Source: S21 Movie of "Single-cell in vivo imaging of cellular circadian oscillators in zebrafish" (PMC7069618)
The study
The authors made a transgenic zebrafish line, Tg(nr1d1:VNP), in which the promoter of the core clock gene nr1d1 drives a short-lived, nuclear Venus fluorescent protein. They image it in living larvae to follow clock gene expression in single cells during development and under different lighting.

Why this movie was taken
It is one of four larvae (DD fish 3) raised in constant darkness, for comparison with larvae raised in light-dark cycles. Green is the nr1d1:VNP reporter, imaged in the pineal gland by two-photon microscopy from the dorsal side. Seven panels, left to right, show the same fish at 3.5, 4.0, 4.5, 5.0, 5.5, 6.0 and 6.5 days postfertilization (every 12 hours). Each panel is an image stack, so the 45 frames appear to step through depth, not time; depth direction and step size are not stated. The paper says stacks were computationally aligned, which probably explains the tilted edges and black areas. No scale bar is given.

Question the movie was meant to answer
In a larva raised without light, how does reporter signal in individual pineal cells compare between the seven ages?

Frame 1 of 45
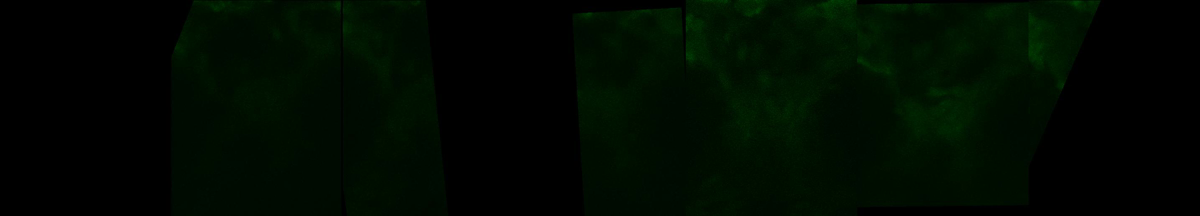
The pineal gland sits at the top of the larval brain, and its photoreceptor-like cells sense light directly and carry their own circadian clocks. From other work, Clock and Bmal proteins drive genes including nr1d1 and the per and cry repressors. Per and Cry shut that drive down, while Nr1d1 protein feeds back to repress bmal1, and each turn takes about a day. Here the nr1d1 promoter makes a nuclear Venus that is quickly destroyed, so a nucleus should stay bright only while its promoter has recently been active. In the zebrafish pineal, light is thought to align cell clocks that already run rather than to start them [PMC4009245]. This larva never saw a light-dark cycle, so the test is whether its cells rise and fall together across the 12-hour samples, cycle out of step, or simply change with age.

This plane does not yet reach clearly reporting pineal cells: no age shows discrete bright nuclei. The tissue gives only a faint, patchy haze, somewhat stronger at 5.5 and 6.0 days than at 4.0, probably autofluorescence or out-of-focus signal from tissue at the edge of the stack. The 3.5-day panel is empty, the 6.5-day one mostly so, and 4.5 and 5.0 lack about two fifths of their tissue, probably from alignment, so none of these gaps says the promoter is off. Successive frames will change depth, not time.

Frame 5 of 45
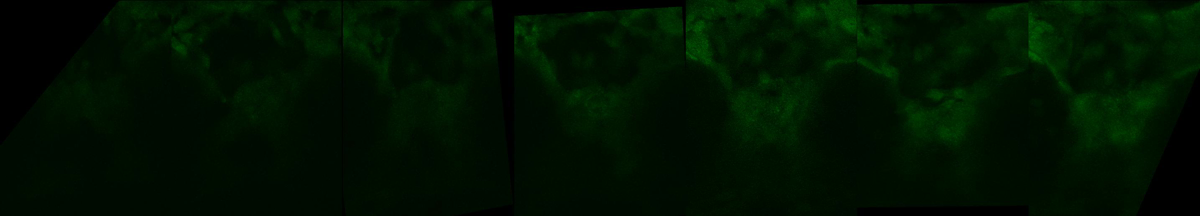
The section has moved in depth to tissue around the brain midline, and the first cells with recent nr1d1 promoter activity are only just coming into view. At most ages a wedge of hazy, finely speckled signal now sits between two dark, rounded lobes, probably brain lobes such as the tectal halves, while thin brighter lines along their borders look like covering tissue or vessel walls. In the darker tissue in front of the wedge, faint compact ovals, including a close pair at 5.0 days and similar shapes at 5.5 to 6.5, already look like Venus nuclei short of focus, and at 6.0 days two small nuclei stand out at the wedge's front edge.

The wedge is brighter at 5.0 to 6.5 days than at 3.5 to 4.5. This extends the age difference suspected earlier, and it shows no obvious 12-hour alternation. If it came from reporter cells just out of focus, nr1d1 drive could be rising with age, but autofluorescence or slightly different depths could do the same. The 3.5- and 6.5-day panels now contain tissue, so their earlier emptiness was indeed missing coverage, not silent cells.

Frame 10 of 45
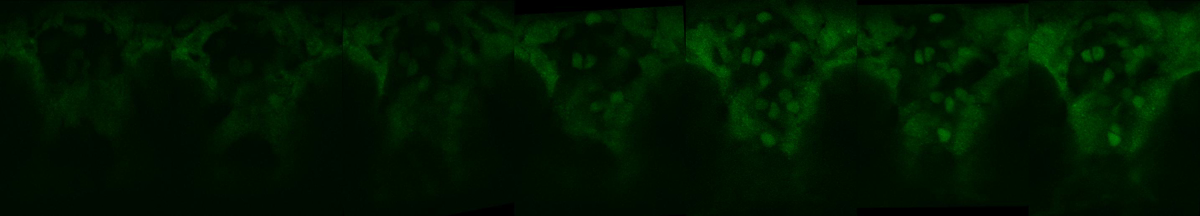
Individual cells at this depth now show recent nr1d1 promoter activity, most clearly at the four older ages. Compact Venus nuclei sharpen into view at 5.0 to 6.5 days, both in the midline wedge between the lobes and in the darker tissue bordering it; whether all of them are pineal is not yet certain.

A close pair of nuclei recurs in the same relative place from 5.0 to 6.5 days, probably the same two cells. At 3.5 to 4.5 days faint ovals lie in a similar position, so cells may already be there with little promoter drive, perhaps slightly more by 4.5 than at 3.5. That favours a rise with age over missing coverage, though depth mismatch or weaker detection could contribute.

The pair stays bright across successive 12-hour samples, with no obvious alternation. Without light to align clocks, developmental activation could outweigh any daily rhythm, but two samples per day cannot exclude weak cycling.

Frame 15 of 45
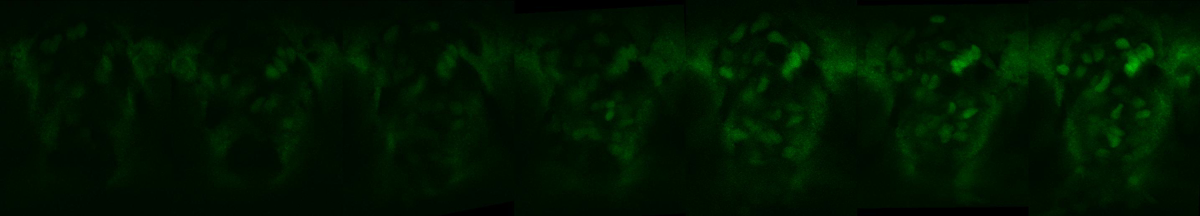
Cells in this part of the brain roof share the nr1d1 promoter's activity but at unequal strengths. A tight group of nuclei on one side of the midline is the strongest, coming into focus over these planes as the earlier pair passes out of focus. A rounded field of many oval nuclei, behind and beside it, probably belongs to the pineal organ itself. The tight group is probably part of the pineal's front margin; the neighbouring parapineal, which migrates to the left of the midline [PMC4958332], is possible too, but the label cannot tell us and the larva's sides are not stated.

The same group is recognizable from 4.0 days onward, dim at 4.0 to 5.0 and about twice as bright or more at 5.5 to 6.5, and faint nuclei lie there at 3.5 as well. This supports a rise in promoter drive with age, and shows the younger cells in this group are weakly active rather than silent. Its brightness does not clearly alternate every 12 hours. The central field looks slightly sparser at 6.0 than at 5.5 or 6.5, but a depth mismatch could explain that.

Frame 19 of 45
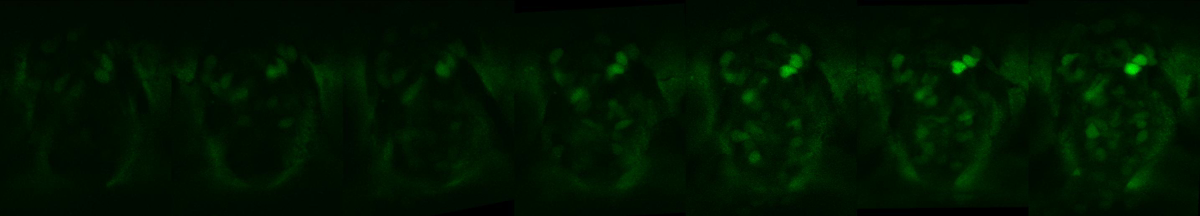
Neighbouring cells are driving the nr1d1 promoter at clearly different strengths. The tight group beside the midline now separates into individual Venus nuclei, two of them far brighter than the rest at 5.5 to 6.5 days, while the third next to them fades, partly because it is leaving focus. Looser nuclei lie across the midline, mostly weaker, although one is already fairly bright at 5.0 to 6.5 and is still sharpening, so the group's lead may hold only at this depth.

The group brightens almost stepwise with age, with 4.0 and 4.5 days alike and 5.0 intermediate. The rounded, probably pineal field follows a similar trend: its interior is nearly dark at 3.5 to 4.5 and holds many reporting nuclei from 5.0. Those younger interiors could be weakly active cells, a lumen, or a mismatched depth.

The field no longer looks clearly weaker at 6.0 than at 5.5 or 6.5, and 4.5 is not brighter than 5.0. A shared 12-hour alternation therefore fits poorly; out-of-step cycling remains possible.

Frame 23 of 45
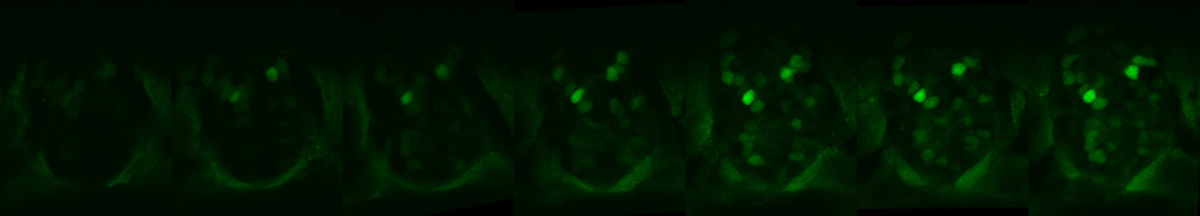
Strong nr1d1 promoter activity is not confined to the tight group. Across the midline, a second cell comes sharply into focus, outshining the group's main nucleus at this depth from 4.5 days onward and approaching it at 4.0.

At the older ages its touching neighbour also sharpens but stays much dimmer, at half the brightness or less. The two lie within about two planes of each other, so they probably differ in real promoter drive. The contrast recurs through 6.5 days, although the neighbour brightens too, suggesting lasting cell-to-cell differences, perhaps in cell type or maturity.

The cell across the midline is barely detectable at 3.5, clear at 4.0 and stronger at each age to 5.5. The tight group's main nucleus, however, is brighter at 4.0 than at 4.5, by about a fifth even when each age is taken at its own best focus, so its rise is not strictly stepwise. Out-of-step rhythms could contribute. At 4.0 days that nucleus is almost as bright as at 5.0, yet the field around it is far emptier, making detection loss alone an unlikely cause of the darker 4.0-day interior.

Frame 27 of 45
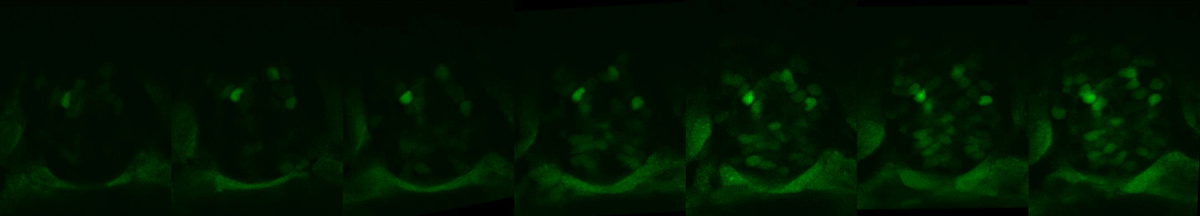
At least one pineal cell is already driving nr1d1 appreciably at 3.5 days, without ever having seen a light-dark cycle. It is the strong cell across the midline from the tight group: its nucleus comes into focus only now at 3.5 days, while its counterpart at 5.5 to 6.5 is blurring, so the ages do not match plane for plane. At its own best focus, this cell is much the brightest at 3.5 days, though only about a third as bright as it becomes by 5.5. It brightens at every sample up to 5.5 days and then levels off, with no 12-hour alternation.

The surrounding field supports the age trend too. At this depth it holds many oval nuclei at 5.0 to 6.5 days, yet only a few faint ones at 4.0 and 4.5 and almost none at 3.5, although the bordering tissue is visible at every age. Probably most pineal cells raise their promoter drive later than a few early ones. Another cell, behind the tight group on its side of the midline, is barely visible at 3.5, faint at 4.0 and 4.5, and strong from 5.0.

At 6.0 days the field is about as populated as at 5.5, further weakening the case for a shared rhythm.

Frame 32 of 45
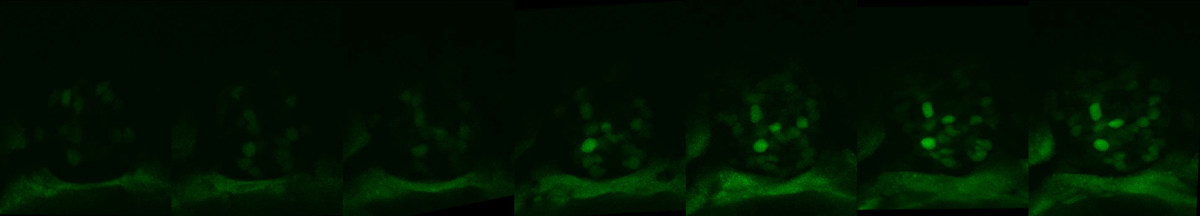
Pineal-field cells do not all raise nr1d1 promoter drive on the same schedule. Deeper in the stack, as the strong cell across the midline from the tight group leaves focus, a large round nucleus sharpens toward the back of the field. It is already strong at 5.0 days, roughly three times its 4.5-day level, and stays so through 6.5. An elongated nucleus close behind the strong cell is faint at 5.0, intermediate at 5.5 and strongest at 6.0 and 6.5. Nuclei in matching positions, probably the same cells, are weak at 4.0 and 4.5.

Several dim nuclei are also scattered through the field at 3.5 days, so weakly active cells are already present at this depth.

Neither bright cell alternates every 12 hours. Cell-by-cell maturation probably sets when each one's drive climbs, perhaps with weak, unaligned rhythms on top. The bordering tissue is also somewhat brighter at later ages, so better detection may exaggerate the rise, but it would not readily give neighbours different time courses.

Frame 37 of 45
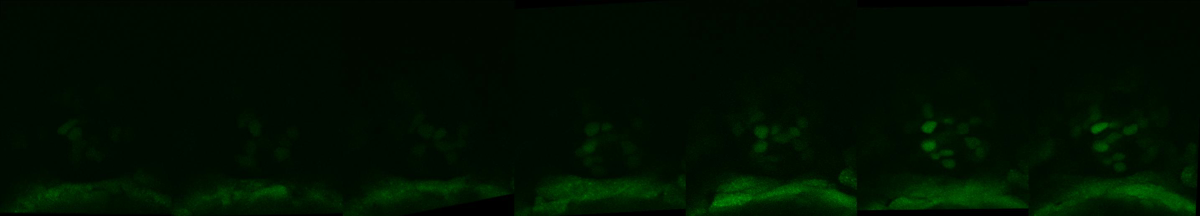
The deeper pineal cells repeat the uneven climb in nr1d1 promoter drive. As the elongated nucleus and then the large round one lose focus, another nucleus sharpens between them at 6.0 and 6.5 days. It outshines the round one at this depth, but only because the round one is already blurring: each at its own best focus, the new nucleus reaches about half the round cell's brightness at 6.0 and about two thirds at 6.5. Its probable counterparts are weak from 3.5 to 4.5 days and intermediate at 5.0 and 5.5, so this cell, like the elongated one, seems to rise later than the round cell, which was already strong at 5.0. A trio of smaller nuclei near the back rim stays modest at 6.0 and 6.5, showing that not every cell reaches high drive.

The bordering tissue is brightest at 5.5 days, yet the new nucleus is stronger at 6.0 and 6.5, so better detection alone explains the rise poorly. There is still no clear 12-hour alternation. The reporting field is thinning at every age, probably because the section is nearing the organ's deep side rather than because cells are switching off.

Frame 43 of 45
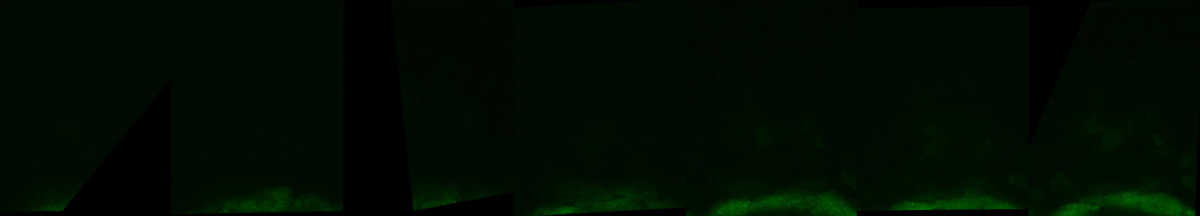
The pineal cells have not switched off nr1d1: the section is passing out the deep side of the reporting population. Nuclei at every age blur and fade in place over a few planes, while the bordering tissue remains visible, most strongly at 5.5 to 6.5 days. The bright cells at 6.0 and 6.5 keep their relative strengths as they fade, as expected for focus loss.

The weak nuclei vanish first at 4.0 and 4.5 days, and slightly later at 3.5 and then 5.0, while a faint haze persists at 5.5 to 6.5. Stronger promoter drive would leave more out-of-focus Venus, but an organ that has grown deeper, or a depth offset, would do the same. One small dim nucleus at the side of the field emerges at 5.5 and 6.5 days, and more faintly at 6.0, as its neighbours disappear. Its matching position suggests the same weakly active cell lying deeper than the rest.

The 3.5-day nuclei outlasting those at 4.0 and 4.5 cautions against a strictly steady rise, without establishing a rhythm. Missing coverage now removes parts of the 3.5-, 4.5- and 6.5-day panels.

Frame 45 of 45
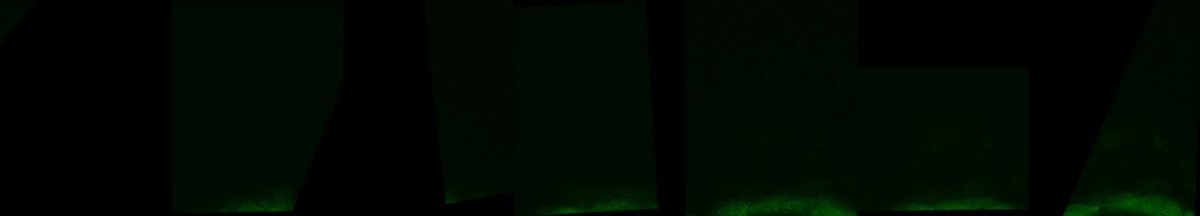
The pineal cells show no new response here; the section is at the edge of the reporting population. The faint Venus haze at 5.5 and 6.0 days nearly disappears. At 6.5 a blurred round spot and the small side nucleus remain, and that nucleus is still faintly visible at 6.0, which fits one weak, deep cell. Alignment has removed almost all of the 3.5-day tissue and clipped several other ages, so the darkness there says nothing about promoter activity.

Across the whole stack, this dark-raised larva's pineal cells mostly increase nr1d1 drive with age, each on its own schedule, with a few active by 3.5 days and some staying modest. A clock gene reporter for per3 also rises during early larval life whatever the lighting [PMC546037]. No cell I could follow clearly alternated every 12 hours. That is compatible with the study's conclusion that darkness dampens single-cell oscillations while the developmental rise persists. Cells that cycle out of step, as proposed for dark-raised embryos [PMC4009245], or phases poorly sampled at 12 hours remain possible, and a light-dark fish is needed to show what darkness changed.

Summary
Zebrafish pineal cells carry their own clocks: Clock and Bmal drive nr1d1, and Per and Cry later shut that drive down. Short-lived nuclear Venus therefore reports recent nr1d1 promoter activity. The frames step through depth, so time runs only across the seven ages.

In this dark-raised larva, a few cells already drove the promoter at 3.5 days. The clearest lies across the midline from a tight front group and was then about a third as bright as it became by 5.5 days. Most pineal cells were weak or undetectable. Activity stayed sparse at 4.0 and 4.5 days, although that cell and the tight group's main nucleus were already bright. From 5.0 days many more cells reported, and by 5.5 to 6.5 days the organ was well populated with active nuclei. Some deeper cells reached high drive only at 6.0 to 6.5 days, and others stayed modest. Promoter drive thus probably rose cell by cell as the organ matured, without light-dark cycles. Nuclei disappearing late in the stack reflect leaving the organ, not cells switching off.

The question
Partly answered. Reporter signal generally rises with age: nuclei above one fixed contrast number roughly 13, 21, 18, 40, 57, 55 and 59 from 3.5 to 6.5 days through the whole depth. Strengths and schedules differ between cells. Frames 15, 23, 32 and 37 show this best; frame 27 shows the early active cell at 3.5 days. Bordering tissue also brightens, by well under twofold, so better detection may exaggerate the rise but cannot explain several-fold increases in some cells. The rise is not strictly steady: the tight group's main nucleus and several weaker cells are slightly dimmer at 4.5 than at 4.0, while the cell opposite keeps rising. No clear alternation continues after this dip, so it does not establish a rhythm. No cell I could follow clearly alternated every 12 hours. This says little about darkness on its own, because one light-dark larva of the same study (S5), measured the same way, did not alternate clearly either, although some of its cells are saturated. Depth mismatch, uncertain cell matching and single fish limit the comparison.

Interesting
First, one cell across the midline from the tight group leads the rest: it is the brightest at 3.5 days and climbs at each sample to 5.5. It may be an early-maturing photoreceptor. The tight group is less likely to be the parapineal than pineal cells, because other larvae (S5, S19) have strong front cells on both sides and strong reporter nuclei sit in the front margin among aanat2-labelled cells in S4; identity remains uncertain. Opsin and parapineal markers combined with the reporter would test this.

Second, two touching cells at nearly the same depth keep very different brightness through 6.5 days (frame 23 shows them), the dimmer at about half or less of its neighbour. This could reflect cell type or maturity; I am moderately confident that their promoter drive differs. Co-labelling with opsin markers, plus a constitutive nuclear reporter for normalization, would separate drive from Venus detection.

Third, deeper cells climb on different schedules: one was strong by 5.0 days, others only at 6.0 to 6.5. Onset might follow cell birth date, but unaligned rhythms could contribute. I am moderately confident of the staggering and unsure of its cause. Birth-dating with imaging every few hours, in normal and clock-mutant larvae, could distinguish these.

